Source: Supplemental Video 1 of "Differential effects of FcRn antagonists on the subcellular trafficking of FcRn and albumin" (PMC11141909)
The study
The authors compare drugs that block the neonatal Fc receptor, FcRn, which binds IgG and albumin inside cells and returns them to the outside. They ask how different blockers (two full-length antibodies and one engineered Fc fragment) act on the receptor and on albumin handling.

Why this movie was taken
It is one of five matching live-cell movies, one per treatment. In this one the cells receive medium only, with no blocker. The cells are human HEK293 cells stably expressing human FcRn fused to GFP, together with β2-microglobulin. Green is FcRn-GFP, the only channel shown. Single panel; each frame is a maximum intensity projection of a spinning disk confocal Z-stack (0.57 µm steps, 40× objective). One stack was taken every 20 min over about 16 h at 37°C; the printed clock runs from 0 to 940 min. No scale bar is visible in the frames seen.

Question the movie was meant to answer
What happens to the amount and distribution of FcRn-GFP in these cells over about 16 h in medium alone?

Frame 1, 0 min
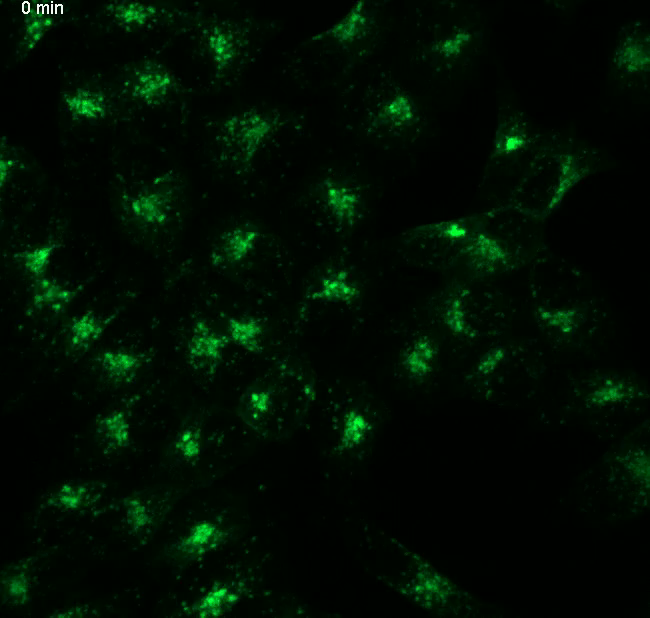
These HEK293 cells make human FcRn, an MHC class I-like heavy chain that pairs with β2-microglobulin to leave the ER and is here fused to GFP. In other work, FcRn resides mainly in endosomes: it binds IgG and albumin, at separate sites, once the lumen acidifies to about pH 6, diverts them from lysosomes, and releases them at the neutral cell surface before being retrieved. The receptor outlives many such trips, so its level reflects synthesis balanced against slow degradation. Blockers that hold or crosslink FcRn could tip that balance toward lysosomes; these cells, given medium only, show what the balance does undisturbed.

At the start, nearly every cell concentrates FcRn-GFP in one compact cluster of puncta, with sparser vesicles scattered toward the periphery. The cluster often sits beside a dark, rounded area that is probably the nucleus. It could be the pericentriolar recycling compartment or early endosomes gathered there: immortalised lines recycle FcRn through Rab11 endosomes, but in primary endothelial cells it sits mainly in EEA1-positive early endosomes (PMC10445748). No organelle marker separates these, or some Golgi. Cell edges are only faintly outlined in a few cells, fitting a small surface pool at steady state. A few cells hold a denser, brighter knot, probably because they are more rounded or express more receptor. A single frame cannot show traffic or turnover.

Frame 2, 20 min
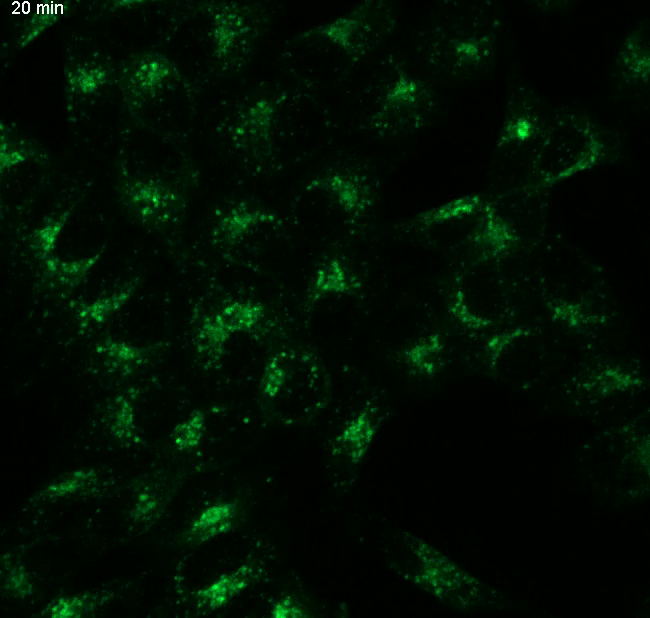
The cells keep FcRn-GFP in the same perinuclear endosomal store, but in many of them the store is now less tightly gathered. Compact clusters have opened into looser groups of separate puncta, and several stretch into crescents along a dark oval that is probably the nucleus, clearest in the neighbouring pair at the left and in two cells right of centre. The brightest area roughly halves while the field's total signal stays within about 1%, so existing receptor is spreading out of dense clusters, with no sign of gain or loss.

Recycling endosomes are held near the centrosome by dynein and carried outward by kinesins, so a small shift in that balance, or cells flattening and shifting as they settle on the stage, could spread the cluster within 20 minutes. A slight focus change could also separate puncta, though it would less easily produce the new crescents. Individual vesicles cannot be followed at this interval, since they move within seconds. Cell edges remain faint, giving no sign of surface build-up.

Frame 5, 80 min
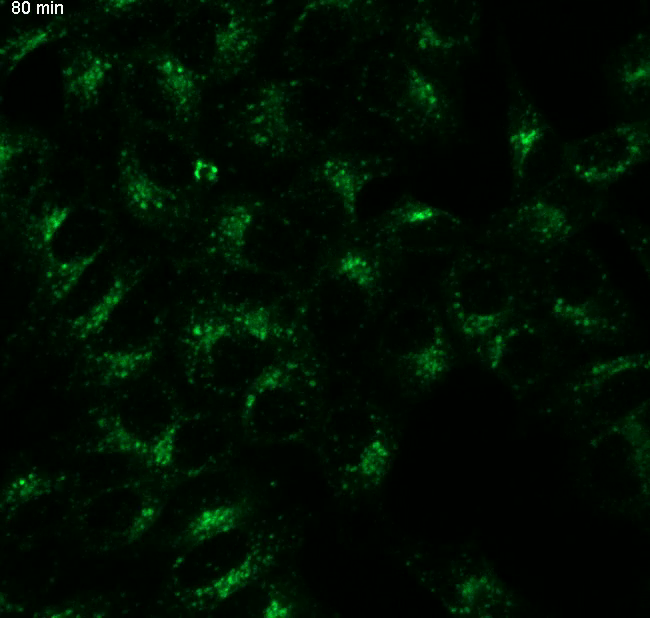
The cells hold their FcRn-GFP in nearly the same amount while they shift and reshape its perinuclear store. Most of the loosening happened in the first 20 min; the brightest area shrinks by only about a quarter more by 80 min, and total signal by a few percent. Individual stores also go both ways: the central cell's store opens into coarse clumps, then gathers again by 80 min, while others stay spread as crescents. This fits endosomes being continually repositioned by microtubule motors as cells and nuclei move.

Below the centre, a cell that was rounded, with puncta around its rim, loses its faint outline by about 60 min and keeps its store as an arc along the probable nucleus. It is probably flattening, perhaps after division, though no division was seen.

A bright, ring-like body appears between cells at 40 min and persists; it could be a cell fragment or swollen endosomes, and one body says little about the population. Nothing suggests substantial receptor loss or surface build-up, as expected if synthesis, recycling and slow degradation stay balanced.

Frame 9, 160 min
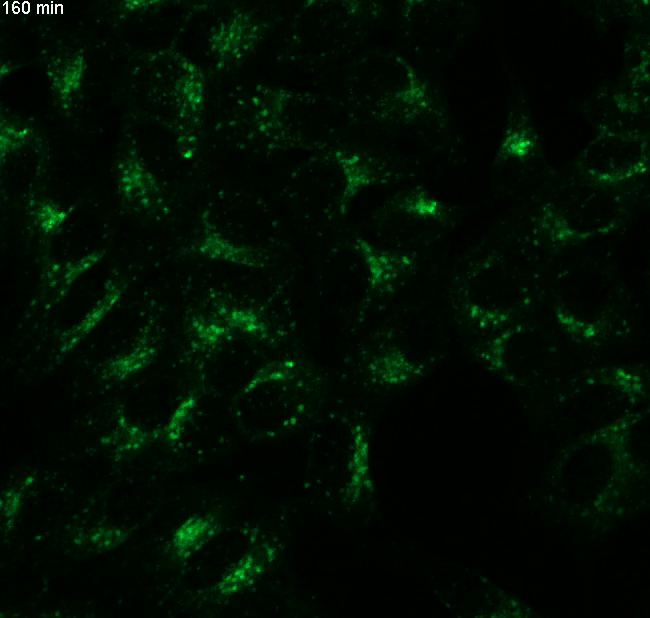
At the upper right edge, a cell passes through what is probably mitosis, the first seen here. Its perinuclear FcRn-GFP store, intact at 80 min, is spread as smooth haze in a rounded body at 100-120 min, and by 140 min a smaller rounded body with clustered puncta sits there beside further puncta at the edge. The field border cuts the cell, so both daughters cannot be confirmed.

Elsewhere cells remodel the store around shifting nuclei. In the cell left of centre, it goes from a compact mass beside the probable nucleus to a crescent beneath it, mostly after 120 min. To its right, a compact store spreads into a branched triangle by 160 min. Microtubule-based positioning, plus nuclear rotation or cell movement, probably explains this. At the large gap, one cell's store lengthens into a strip on the side facing the open space. In other migrating cells, the centrosome and recycling endosomes often face the front, but squeezing between nucleus and edge would look similar. Opposite, a cell moves modestly into the gap.

The ring-like body dims, breaks into an arc and ends against the store of the cell above, so it may be engulfed debris or that cell's own swollen endosome. Field signal slips by about 8% as a cell below the gap leaves view; bleaching or modest turnover could add to this. No surface build-up appears.

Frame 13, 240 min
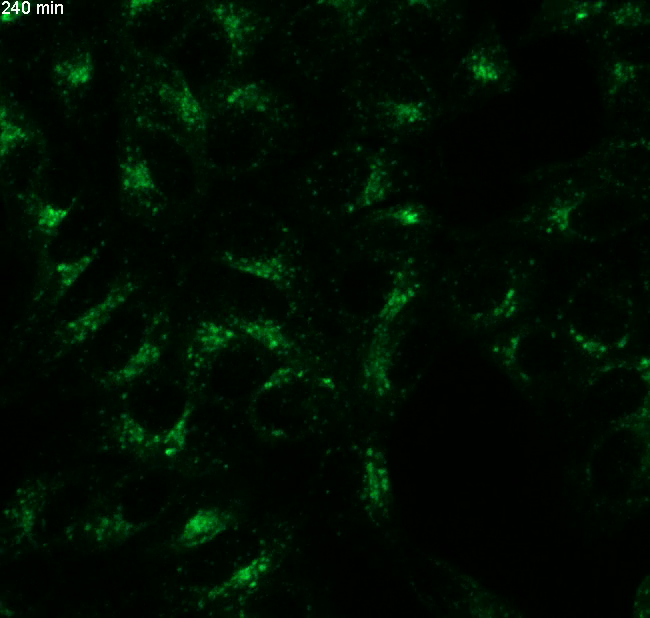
The cells still hold a steady FcRn-GFP pool, and the largest changes now come from cell migration. A cell at the upper right crosses the open space over the whole 80 min with its compact store intact, and until about 200 min its faint body, with a probable nucleus, trails behind. The cell whose strip-like store faces the large gap also edges into it. Both support a front-facing centrosome and recycling compartment, though two cells cannot establish a rule. The cell opposite now draws back, so its earlier advance was not sustained.

Elsewhere, the central triangular store lengthens into a strip beside its probable nucleus. In the cell to its right, the store shifts progressively from beneath the nucleus to its side, probably through nuclear rotation or centrosome movement. Near the top, scattered coarse puncta regather into a cap by 240 min, showing that dispersal is reversible. The ring-like body is no longer distinguishable. Without consistent dimming or surface build-up, this is relocation of receptor, with no sign of net loss.

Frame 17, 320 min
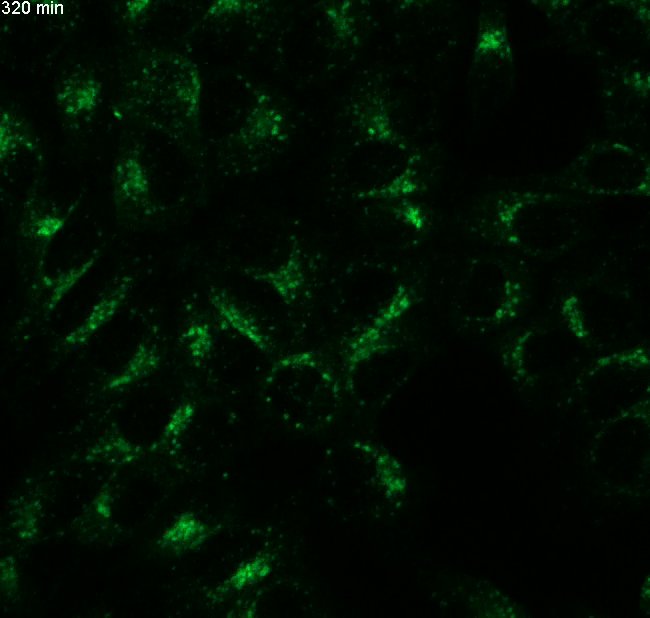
The cells keep relocating a steady FcRn-GFP pool, and several migrate with the store ahead of the probable nucleus. The migrant at the upper right continues toward the field's edge until 300 min, its faint tapered body trailing, but by 320 min its store has already moved back. On the right, an elongated cell stays put until about 280 min, then moves toward the centre, its store leading and spreading against the nucleus. The cell beside the large gap advances slightly, mainly in the last 20 min. These cases still suggest a link between recycling compartment and direction of travel, but the reversal is a caution, and pushing by the nucleus remains possible.

In the centre, two stores that formed a nearly continuous arch separate by 280 min; one then narrows into a strip squeezed between probable nuclei. At the upper left, one cell disperses its store across a rounded body by 320 min. Endosomes can scatter like this on entry to mitosis, but flattening is equally possible and no division is visible. The cap near the top loosens again. Neither net receptor loss nor surface build-up is apparent.

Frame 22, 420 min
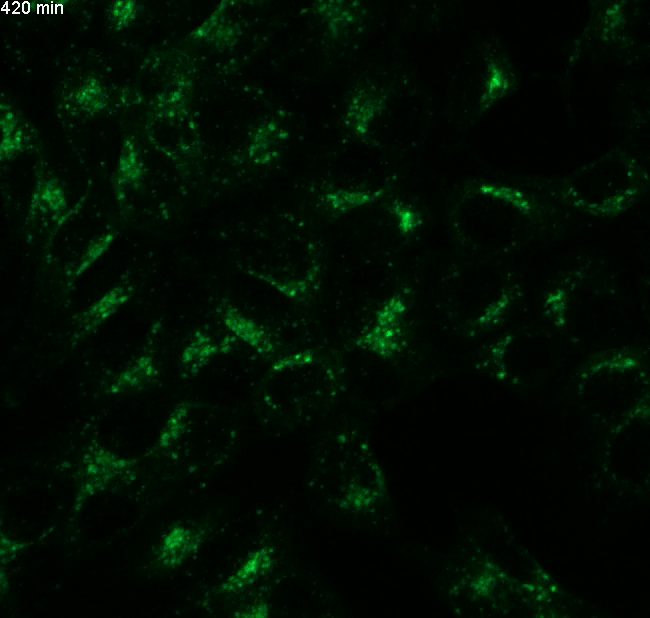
A cell at the upper left has probably divided, and its FcRn-GFP store followed the division. The store dispersed at 320 min belongs to a cell that rounds by 360 min into a smooth, hazy sphere with almost no cluster. By 400 min two adjoining bodies with separate puncta occupy its place, and by 420 min they are flattening. This favours mitotic entry over the flattening I also considered. Mitotic cells typically scatter endosomes and Golgi as microtubules form the spindle, then regather them in each daughter, so the haze is probably dispersed receptor rather than degraded receptor; chromosomes are unlabelled.

Migration looks less directed than I suggested. The upper-right migrant keeps backing into the field until about 360 min, then lingers. The right-hand cell's leading store slides over its probable nucleus, and the gap-edge cell's store loosens and shifts off the gap-facing side. Store position therefore predicts travel only weakly. Receptor shows no net loss or surface build-up.

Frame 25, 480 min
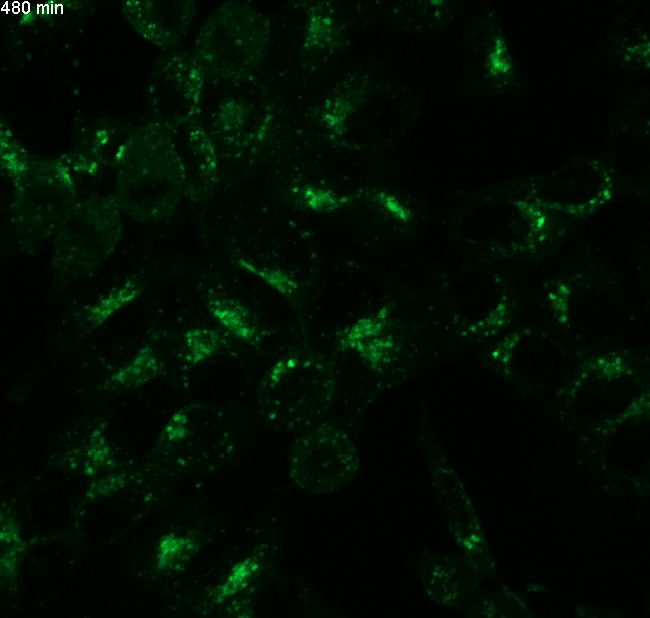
Several cells at the upper left enter mitosis almost together, and each loses its perinuclear FcRn-GFP store as it rounds. One is a rounded body of fine puncta around a dark central bar at 440 min; by 480 min smaller bodies with bright, coarse clumps lie in its place. Another, near the top, is hazy by 440 min and a sphere crossed by a similar bar at 460 min. By 480 min at least two more neighbours are smooth, hazy bodies with such bars. The bars are probably metaphase chromosomes excluding receptor, so mitosis explains this rounding better than loss of adhesion alone. The patch also draws together, baring space around it, partly because rounded cells cover less ground and perhaps because neighbours retract. The haze is probably receptor spread through small vesicles, perhaps with some in the ER; local loss cannot be excluded.

Beside the large gap, a cell retracts by 440 min and is a sphere with scattered puncta by 460 min, probably entering mitosis, though it has not divided. From below, another narrows into a spindle reaching into the gap, its brightest puncta toward its rear. Flat cells elsewhere keep their stores, with no general receptor loss.

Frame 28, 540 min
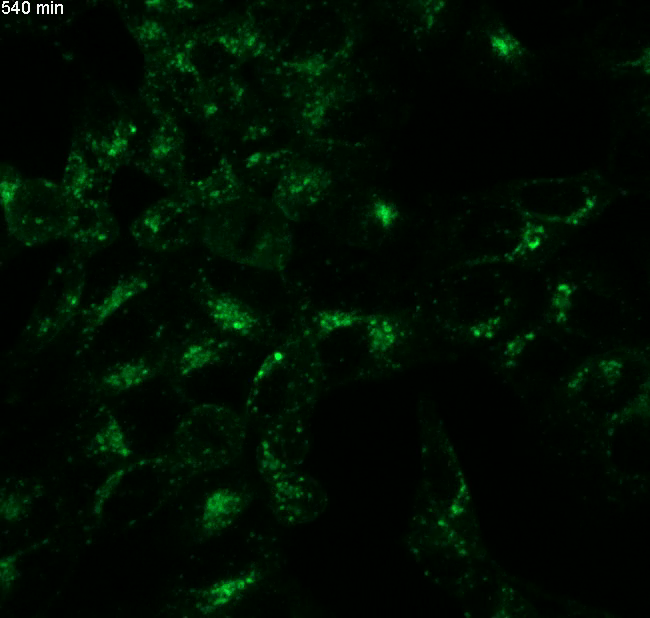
The cells at the upper left leave mitosis and rebuild their punctate FcRn-GFP stores, so the haze at 480 min was mostly dispersed receptor rather than the local loss I left open. The central hazy cell with a bar gives way to two smaller hazy bodies by 500 min, the lower regaining coarse clumps by 520 min. At the top edge, bright clumps face each other across a dark line at 520 min, probably in two daughters. A larger sphere crossed by a bar at 500 min rounds on through 520 min and is replaced by coarse puncta by 540 min, though one sphere at the far left stays hazy. Recovery this quick fits regathering better than new synthesis.

Beside the large gap, the sphere gives way by 520 min to irregular clumps of puncta, and by 540 min to two adjoining bodies, supporting mitosis. To its left, a neighbour shows the opposite phase: its store loosens, breaks into a peripheral ring by 520 min, then becomes fine scattered puncta in a rounded body. Above, a cell's strip-like store also vanishes into haze between 520 and 540 min, leaving a dark central bar. Both have probably entered mitosis.

Flat cells elsewhere keep their stores, with no general loss or surface build-up.

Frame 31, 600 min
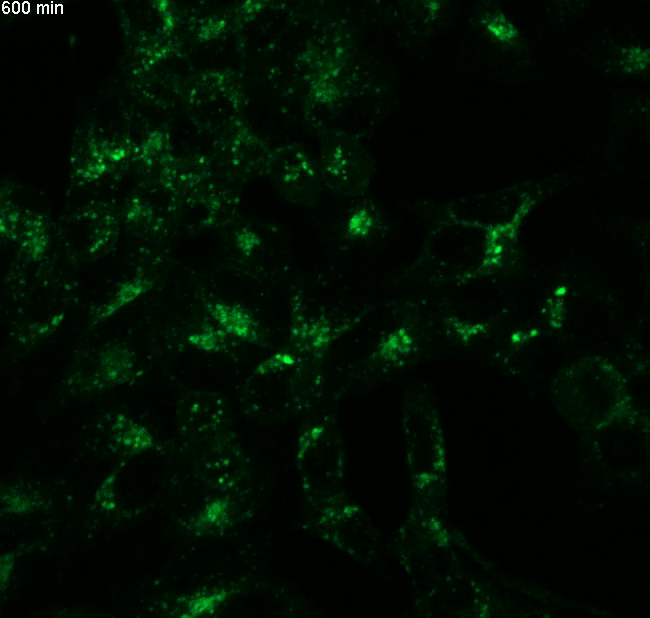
Several cells complete division, and their FcRn-GFP stores show the whole cycle of dispersal and regathering. Next to the isolated compact store near the centre, a cell with a store at 540 min is a hazy sphere crossed by a dark bar at 560 min, probably the metaphase chromosome plate excluding receptor. It holds scattered puncta at 580 min and is two adjoining bodies by 600 min, each with clustered coarse puncta. Such fast return favours reassembly of existing endosomes over new synthesis.

The two suspected mitoses noted earlier gain support. The strip-store cell shows a similar bar at 540 min, and a compact cluster reforms there by 600 min, probably in one daughter. The rounded cell left of the gap stays spherical until 580 min, then yields two groups of puncta. The earlier gap-edge pair separates and elongates, with receptor lining the probable nuclei.

At the right, another store loosens into a hazy, rounded body by 600 min, possibly entering mitosis. Non-dividing cells show no general receptor loss or surface build-up.

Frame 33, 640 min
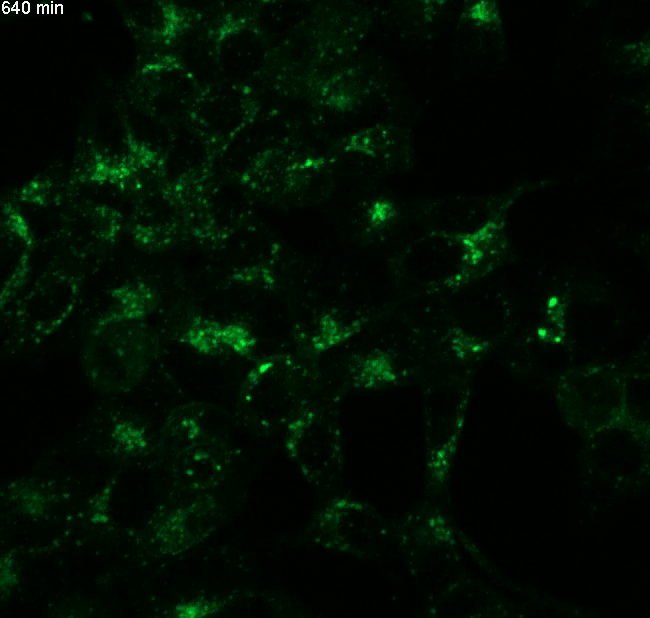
The newly divided cells are moving from mitotic regathering back to interphase FcRn-GFP stores. In the pair beside the isolated compact store, both daughters flatten and draw apart by 640 min. One gathers its coarse puncta into an arc over the probable nucleus, the other into a bright strip. The pair left of the gap lags: each daughter is still rounded, with a few large puncta clustered centrally, probably near the re-forming pericentriolar compartment. Just above this pair, the stores of two neighbouring cells come to lie against each other as one bright mass by 640 min.

Meanwhile, a cell farther left loses its diffuse store to haze by 620 min and is a sphere by 640 min, probably entering mitosis. Below the lagging pair, a compact store spreads widely between 620 and 640 min; mitotic entry or flattening could explain that.

The hazy cell at the right shows a faint dark band at 600-620 min and turns angular by 640 min without dividing, so mitosis remains likely but unproven. Receptor lines its contact with a neighbour, perhaps where two membranes overlap, so this does not establish surface build-up. The spindle-shaped cell now reaches across the large gap. Other cells retain their stores, with no general loss.

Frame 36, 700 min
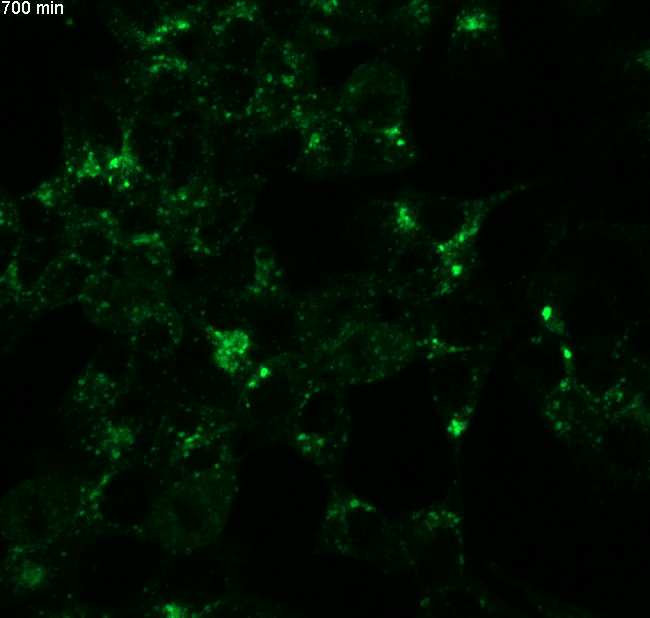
Cells finish and begin division side by side, and their FcRn-GFP stores follow. At the right, the hazy angular cell is replaced at 660 min by two adjoining rounded bodies of coarse puncta, completing the division suspected earlier; they flatten by 700 min and the bright contact line fades. At the lower left, the sphere likewise gives way by 660 min to two rounded bodies with clustered puncta. Below it, the cell whose store spread at 640 min is hazy around a dark bar from 660 to 700 min, favouring mitosis over flattening. Near the top, another hazy cell shows such a bar at 660-680 min and coarse puncta in its place by 700 min, as a neighbour rounds up hazy.

Two neighbouring cells above the large gap disperse their stores one after the other, probably entering mitosis. The store nearest the gap breaks into fine puncta between 660 and 680 min; the triangular store beside it stays compact until 680 min, then scatters by 700 min. Loss this sudden fits microtubule reorganisation better than degradation, though these bodies are not clearly spherical and retraction remains possible.

Interphase stores elsewhere persist, without general loss or surface build-up.

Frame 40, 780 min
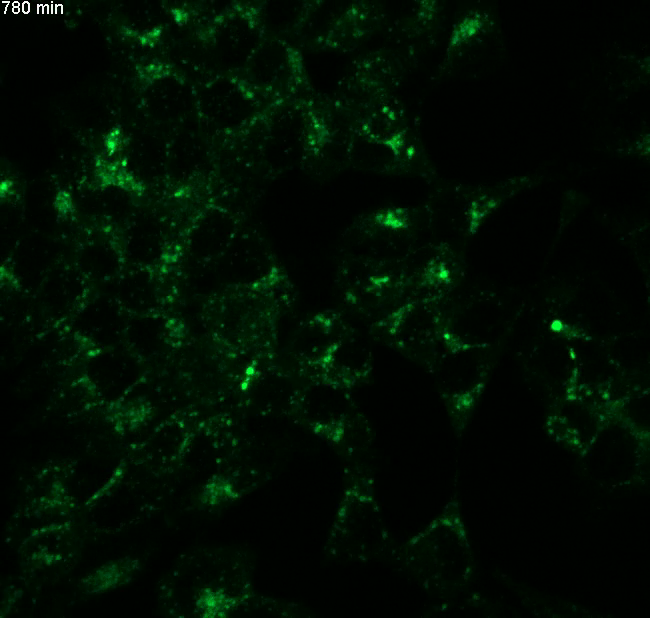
The two neighbouring cells above the large gap complete their divisions in the order they dispersed their FcRn-GFP stores, strengthening the mitotic reading over retraction. The one nearest the gap is a smooth, hazy sphere at 720 min and gives way to two facing groups of puncta by 740 min. Its neighbour stays hazy at 740 min, then regains coarse puncta by 760 min, probably in two daughters, though crowding hides their exact borders. By 780 min some of these puncta have merged into strips and clumps, as recycling endosomes regather around re-formed microtubule centres.

To their left, the bright mass where two neighbouring stores met at 640 min now disperses. It is compact until 740 min, loses both lobes by 760 min and leaves fine puncta across two hazy areas by 780 min, so both cells have probably entered mitosis. The isolated compact store beside the pair born at 600 min, by contrast, stays gathered. At the lower left, the cell with the dark bar is replaced by coarse puncta by 720 min, consistent with mitotic exit. The hazy round cell near the top is replaced by 760 min by two adjoining groups of puncta, probably daughters.

Other stores persist, with no general receptor loss or surface build-up.

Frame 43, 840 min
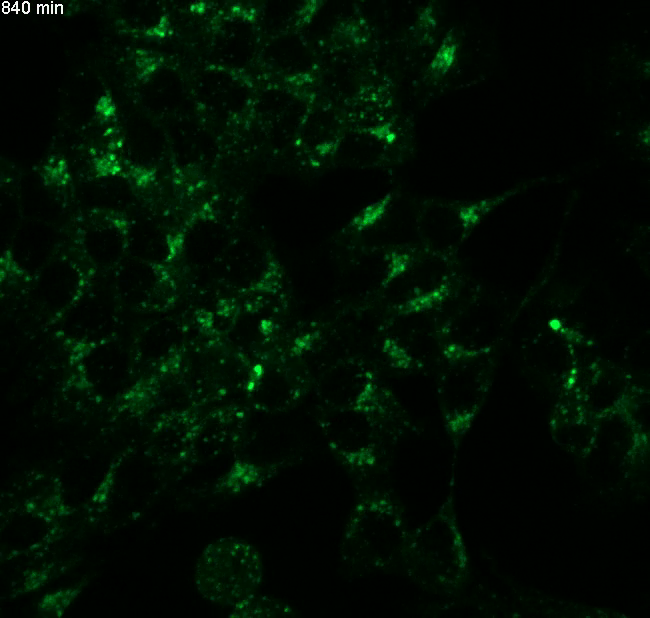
Mitotic dispersal and regathering of FcRn-GFP continue, with neighbouring cells at different stages. Of the two cells whose stores formed the bright mass, the upper has a dark bar amid fine puncta at 800 min and is hazy at 820 min. By 840 min it shows several coarse clumps on either side of a faint membrane line, probably two daughters. The lower is still hazy, without a clear division. At the lower edge, a broad, flat cell scatters its store into puncta by 800 min, keeping one bright knot until about 820 min, and is a smooth sphere with evenly spread puncta by 840 min. It is probably entering mitosis, but no division is visible yet.

Above the large gap, the recently divided cells condense loose puncta into compact strips and wedges, mostly by 820 min, as expected when interphase microtubules gather recycling endosomes around centrosomes. Near the top, the puncta of the probable daughters seen at 760 min spread finely over one rounded area by 800 min and do not regather into compact stores by 840 min, so that division stays less certain than the others.

Other stores persist, with no general receptor loss or surface build-up.

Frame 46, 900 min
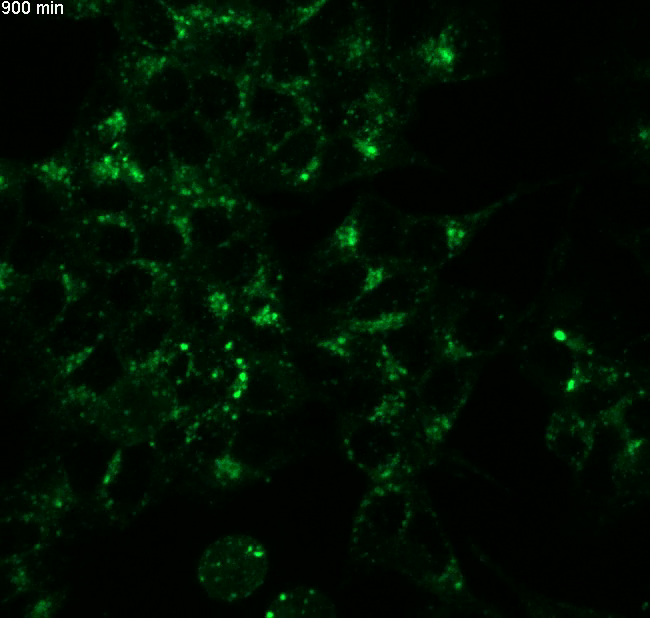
Both cells that lost the bright mass of FcRn-GFP now rebuild their stores. In the upper one, loose clumps gather into two compact stores, one mostly by 860-880 min and the other by 900 min, probably one per daughter as microtubules refocus. In the lower one, haze gives way to two groups of very bright, coarse clumps by 860-880 min, probably a second division, though its borders are unclear.

The sphere at the lower edge remains round for the full hour without dividing. Its fine puncta become fewer and coarser, some bright at the rim, so endosomes may be clustering or fusing. It shows no dark bar. A neighbour beside it has rounded by 860 min; because the first sphere has not shrunk, this is probably another cell rather than a daughter. Prolonged mitosis is possible, but so is detachment or stress, so my mitotic reading is now less secure.

In the lower-left crowd, another cell's puncta fade into a smooth, hazy body by 900 min, probably mitotic entry. Cells spread into the near part of the large gap and close it between 840 and 880 min, as the thread that bridged it shortens. Flat cells elsewhere keep perinuclear stores, with no general receptor loss or surface build-up.

